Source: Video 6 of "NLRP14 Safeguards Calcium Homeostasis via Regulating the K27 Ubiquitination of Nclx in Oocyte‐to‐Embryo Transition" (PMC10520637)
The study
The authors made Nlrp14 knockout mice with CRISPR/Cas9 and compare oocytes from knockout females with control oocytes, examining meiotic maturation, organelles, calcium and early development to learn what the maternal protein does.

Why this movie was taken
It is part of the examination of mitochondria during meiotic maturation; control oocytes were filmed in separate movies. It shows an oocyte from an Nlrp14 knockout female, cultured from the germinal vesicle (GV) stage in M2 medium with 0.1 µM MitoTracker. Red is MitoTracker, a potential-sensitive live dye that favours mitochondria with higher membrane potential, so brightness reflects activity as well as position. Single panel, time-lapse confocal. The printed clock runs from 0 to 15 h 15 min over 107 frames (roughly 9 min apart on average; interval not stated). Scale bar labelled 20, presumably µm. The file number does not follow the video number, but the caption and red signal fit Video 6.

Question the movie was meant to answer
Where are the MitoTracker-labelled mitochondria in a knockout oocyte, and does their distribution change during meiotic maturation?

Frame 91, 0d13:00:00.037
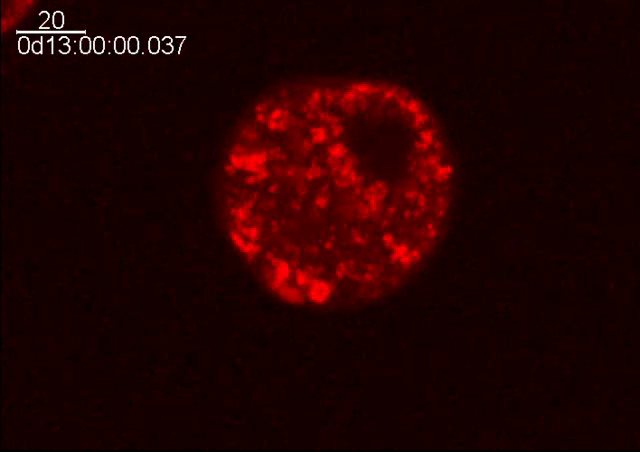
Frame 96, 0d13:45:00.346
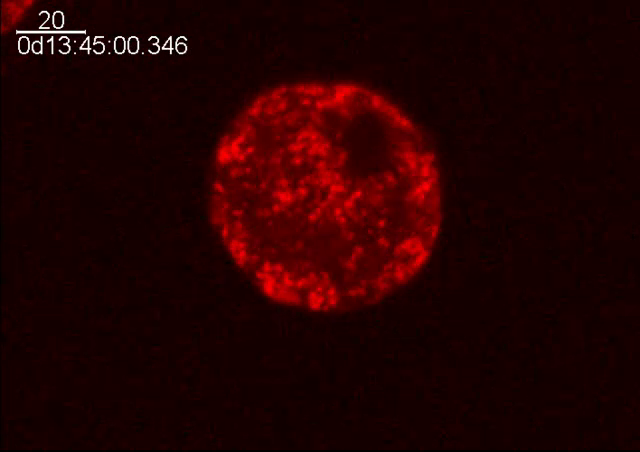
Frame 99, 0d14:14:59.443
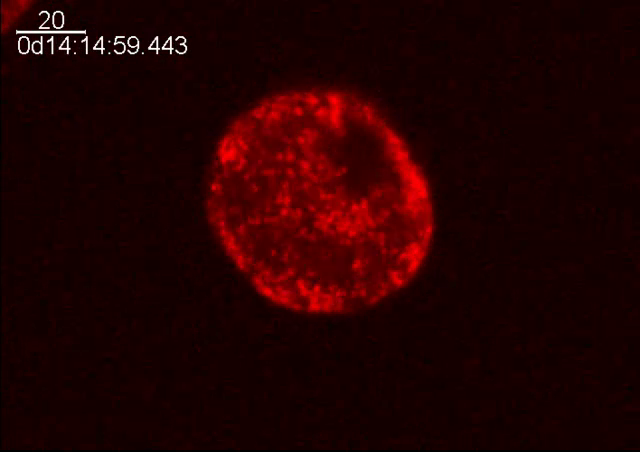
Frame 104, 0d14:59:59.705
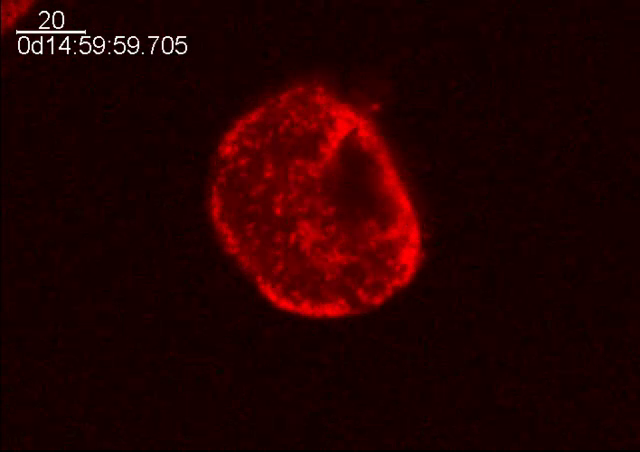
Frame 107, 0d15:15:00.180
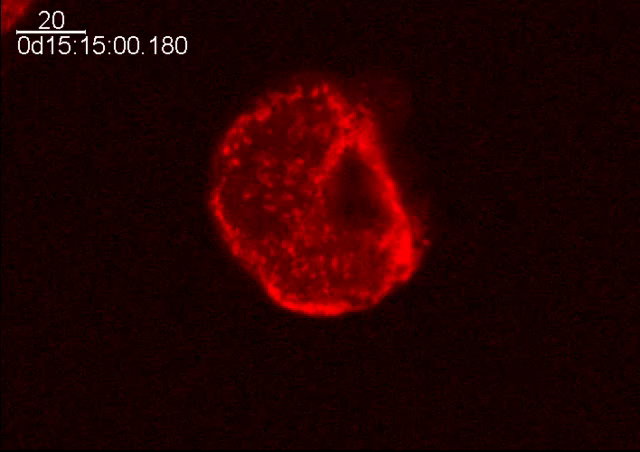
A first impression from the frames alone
The cortex flattens progressively and haze appears outside it. Seen: from about 14 h 15 min the cortex next to the core flattens, the cell becomes pear-shaped, and faint signal with small specks appears outside the flat side by 15 h and strengthens by 15 h 15 min. Known: polar body extrusion happens next to a cortical spindle at about this age. Inference: a polar body mostly out of section is plausible, but blebbing, fragmentation or early degeneration fits too. The movie ends before these can be separated.

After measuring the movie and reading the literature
Late flattening is probably polar body extrusion
In the last 90 minutes of this movie one side of the single knockout egg cell pulls flat and dim material appears outside it, most likely the ordinary shedding of the first polar body, but the dye marks only mitochondria and the movie ends before this can be confirmed.

First, what could not be tested. This movie has no brightfield, DNA, membrane or viability label, no other planes, and stops at 15:15. Whether a separate polar body forms is therefore unseen (0 of 1 oocyte), and everything below is about one cell.

The observation holds. Up to 13:45 the upper-right edge of the red outline sits at 122-125 px. Over 7 time points it retreats step by step to 94 px, about 9 µm, while the long axis is steady and the axis ratio falls from about 0.93 to 0.78. It begins one or two time points before the reader's 14:15. Outside that face only, at 16-20 px from the edge, signal rises from about 2 to 22 grey levels; the opposite side stays at 2-4. The image then shows specks and two dim lobes.

The best explanation is first polar body extrusion, about 75%. In Video 8, the 1 other knockout oocyte has an unmistakable brightfield polar body at 13:45, which in red is only a smudge of about 12 grey levels against 110 for the cell. A faint haze is thus what a polar body can look like with this dye. A control oocyte, 1 of 2 in Video 5, divides at 14:45-15:45. The haze lies over the mitochondria-poor core, which shrinks by more than half. Normal anaphase I includes axial shortening and protrusion (PMC6168559), and the paper states normal extrusion rates in these knockouts.

Several measurements go the other way. The Video 8 outline was just as unequal at 4:00-5:30, long before its polar body was recorded, so flattening there does not mark extrusion. An undivided control oocyte in Video 5 shifts and briefly changes shape at 14:45, then recovers. Here a bright mitochondrial rim separates core from haze, the core moves inward rather than toward the upper edge, and the shortening is about twice the published value. The cell also shifts 10 px at onset. Since MitoTracker does not mark the membrane, "the cortex flattens" strictly means that the mitochondrial border retreats.

Blebbing or early degeneration keeps about 12% and abnormal extrusion about 7%. No effect of the knockout can be claimed: Video 7 ends at 7:30, and a control oocyte in Video 5 itself divided into similar halves, so filming conditions alone may disturb division.

The paper does not describe this moment in the passages read, though it states normal extrusion. What remains as new is only one more view of a known event with an unsuitable label. Low interest.

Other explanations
(a) Blebbing, fragmentation or early degeneration, about 12%. For: two lobes, specks, long exposure. Against: gain of outside signal on one side only; body mean rises gently, 90 to 99. No viability test possible.
(b) Failed or abnormal extrusion (receding protrusion, large polar body), about 7%. For: rim between core and haze, larger shortening than published, one control oocyte in Video 5 dividing into similar halves. Against: nothing decisive; movie ends too soon.
(c) Roll or focus drift bringing an existing out-of-plane object into view, about 5%. For: 10 px shift at f96; a control oocyte in Video 5 also shifts about 13 px and changes shape at 14:45. Against: monotonic over 7 time points with no recovery and a steady long axis.
(d) Neighbouring object or imaging artefact, about 1%. The other bright object stays in the far top-left corner; background and far sectors are flat.

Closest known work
Nearest: PMC6168559 (opened), anaphase I in normal mouse oocytes: membrane protrusion starts only after anaphase onset, with 5.3 µm axial shortening. Same: shortening along the axis through the core, late in meiosis I. Differs: the passages read use spindle, membrane and actin labels; normal oocytes; about half the shortening. Left as new: only that the event is seen in MitoTracker in 1 Nlrp14 knockout oocyte, which is not a finding.
PMC3179692 (opened): cap protrusion plus one-sided furrow; meiosis II.
PMC6959240 (opened): mitochondria encircle the meiosis I spindle; about migration.
PMC7341875 (not opened, abstract): protrusion moulded around the spindle.
PMC10520637 (source, opened): normal extrusion rates stated.
Exclusion of most mitochondria from the first polar body is established knowledge; one search for a primary paper did not retrieve it.

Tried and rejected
Smooth nine-minute progression: rejected, frames repeat and the real interval is 15 min. My first draft used the flattened face of the Video 8 oocyte as support; measured, its axis ratio was already 0.745-0.77 at 4:00-5:30 and its radius at the polar-body angle was 78 px at 5:30 and 77 px at 13:45, so that argument is withdrawn. The haze areas and the "about 17%" from a check are also dropped, because that mask mixed edge halo with haze; replaced by distance bins. First sector script failed on dim frames and was rerun. Cluster dispersal at onset: only a gradual decline, 0.27 to 0.22, not used. Neighbour, gain change and general loss of dye: rejected. Video 7 comparison impossible (ends 7:30).

